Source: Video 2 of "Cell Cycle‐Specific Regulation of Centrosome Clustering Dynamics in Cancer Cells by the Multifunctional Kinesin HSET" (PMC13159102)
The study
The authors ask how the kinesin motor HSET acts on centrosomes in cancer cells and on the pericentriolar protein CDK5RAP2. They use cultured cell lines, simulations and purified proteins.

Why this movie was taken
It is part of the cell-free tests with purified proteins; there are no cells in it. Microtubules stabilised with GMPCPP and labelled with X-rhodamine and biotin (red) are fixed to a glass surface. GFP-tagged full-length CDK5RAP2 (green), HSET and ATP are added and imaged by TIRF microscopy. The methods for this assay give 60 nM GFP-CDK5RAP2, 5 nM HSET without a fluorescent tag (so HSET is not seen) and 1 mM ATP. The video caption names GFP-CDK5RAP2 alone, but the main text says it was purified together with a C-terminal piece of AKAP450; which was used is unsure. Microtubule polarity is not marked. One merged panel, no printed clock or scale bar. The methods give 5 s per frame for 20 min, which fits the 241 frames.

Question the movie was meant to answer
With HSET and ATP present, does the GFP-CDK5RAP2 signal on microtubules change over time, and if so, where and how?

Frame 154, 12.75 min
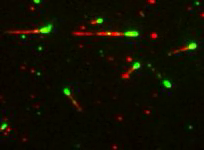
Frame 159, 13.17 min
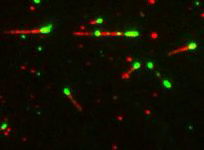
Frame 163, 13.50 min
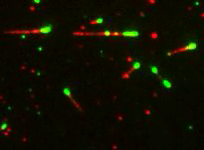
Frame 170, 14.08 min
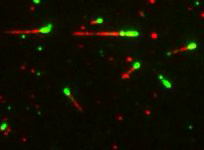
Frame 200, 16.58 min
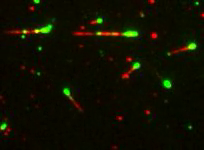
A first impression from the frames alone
CDK5RAP2 seems to board as ready-made, transport-competent clusters. Seen: on two separate tracks a bright GFP cluster appears within one 5 s step (13.00 and 13.08 min) with no comparable precursor on the shaft, then travels toward the loaded end. Similar one-step arrivals occur at 3.33, 8.67, 9.92, 11.42 and 16.08 min. Known: single HSET motors are poorly processive, while teams walk far. Inference: CDK5RAP2 assemblies may gather several HSET motors before or just after landing, so that cargo assembly itself creates the processive unit. With HSET at 5 nM and CDK5RAP2 at 60 nM, this could let a scarce motor move abundant cargo. Unseen lattice growth between frames, or a cluster dropping into the TIRF field, remains possible.

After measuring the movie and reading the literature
Ready-made CDK5RAP2 clusters land, then ride away
In one cell-free movie, most bright clumps of the centrosome protein CDK5RAP2 (14 of 19) appear on a microtubule at near-full brightness within one 5-second step and then move to one end, as expected if clumps formed in solution are picked up and moved, though the motor itself is not visible.

HSET is a kinesin that works poorly alone. The first reader asked whether CDK5RAP2 reaches microtubules as finished clusters, each already a working carrier. The key test of that, seeing HSET at landing, cannot be run here: HSET is unlabelled and frames are 5 s apart. The landing itself can be tested, and it holds.

On the faint microtubule the signal goes from 43 to 4367 in one step at frame 157, and on the long filament from -30 to 4870 at frame 158. Both clusters then travel to the loaded end. Among 19 bright automatic tracks, 14 arrive with at least 80% of their later brightness; four arrive at about half. A separate search found 25 abrupt bright arrivals on all six microtubules, 24 with less than a quarter of the signal beforehand, although that search discards gradual ones by design. An injection control shows that idealised growth lasting 10 s or more would not look like this, but growth within 5 s sometimes would. Drift and repeated frames are excluded.

Were the clusters made in solution? Away from microtubules, 21 spots of comparable brightness and width appeared, mostly for one frame. That supports pre-assembly at the 60 nM used for transport, a small addition because the paper's condensate tests are described at 600 nM and its phase diagram starts at 250 nM. One cluster doubled as a nearby glass-bound spot vanished, a possible capture, seen once.

Does assembly create the processive unit? That is untested. Forward motion in the next frame (19 of 20) fits motors already aboard, but 5 s is ample for loading from the lattice, and the paper's AZ82-treated condensates bind without moving. Dim spots move in the same direction at the same speed, so large size is not required.

The paper already covers most of this. Fig 4J-L appears to be this filament, with bright lines starting at times that match frames 41, 158 and 190; Fig 4I shows similar abrupt starts without AKAP450. Its text says condensates form in assay buffer with or without HSET, comigrate with it, move independently of size and raise its processivity by clustering it. Fig S6 images could not be opened. The nearest independent work, on HSET-tubulin clusters and quantum dots, shows the same principle. What is left is a landing count from one movie.

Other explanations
1. Fast growth on the lattice between frames. For: growth under about 5 s is not excluded per event; 4 of 19 tracks do brighten after arrival. Against: 24 of 25 abrupt arrivals have under 25% precursor (search favours this), and equal-sized spots exist off the lattice. About 10%.
2. A glass-bound or tethered cluster is captured, or drops into the TIRF field. For: a stable glass spot near the lower-left microtubule vanishes between frames 37 and 38 as a cluster about 7 px away jumps from 1632 to 3445. One case, and the spot (about 700) is smaller than the jump. A minority route, about 5%.
3. HSET loads only after landing. For: the paper's complex binds microtubules weakly alone, AZ82-treated condensates stay bound, GFP-HSET coats the lattice. Against: nothing decisive; forward motion within one frame (19 of 20) still leaves up to 5 s for loading. About 50%; compatible with landing of ready-made clusters.
4. Large cluster size is what creates the processive unit. Against: dim spots move the same way at the same speed. They may still hold several motors, so motor clustering itself is untested.
5. Artefact (drift, spliced frames, compression). Against: checks, and directed multi-frame tracks. Under 1%.

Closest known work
PMC13159102 (source, opened): same movie and same mechanism; lacks a landing-step measurement.
PMC6037785 (opened, passages; nearest independent paper): HSET is nonprocessive singly; soluble tubulin builds multi-motor HSET-tubulin clusters that run processively, and HSET on quantum dots (2-3 motors) runs about 4 um. Same principle; cargo differs, and AUC found few clusters in solution though they were enriched on microtubules.
PMC13265731 (opened, passages): IFT52/70 makes HSET oligomerise and run processively, with end retention. Different partner, no large condensates.
PMC12273628 (opened, passages): CDK5RAP2 scaffolds formed in vitro recruit HSET, which clusters them. Same pair; no single-microtubule transport in the passages read.
PMC4802056 (abstract only): CEP215 (CDK5RAP2) binds HSET. PMC11526910 (abstract only): motor clustering on kinesin-1 vesicles.
Left as new: only the landing-step count, from one movie.

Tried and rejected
Landing enrichment: 7.7 bright events per 1000 px on microtubules against 0.9 off, but brief off-lattice visits are undercounted at 5 s, so no capture preference is claimed. Speed against brightness: none. Arrival brightness against time: Spearman 0.16, p=0.17. Went against the reading: 4 of 19 bright tracks arrived at half brightness or so; 1 of 25 arrivals was a one-frame flash; lower-left cluster doubled in one step at frame 38; 1 of 20 first steps was backward (long 102). Three arrivals were followed for one frame only by the tracker (midshort 138, top-left 60, right 14); the kymographs show the first two joining the pile. A first run of this search failed with a code error.

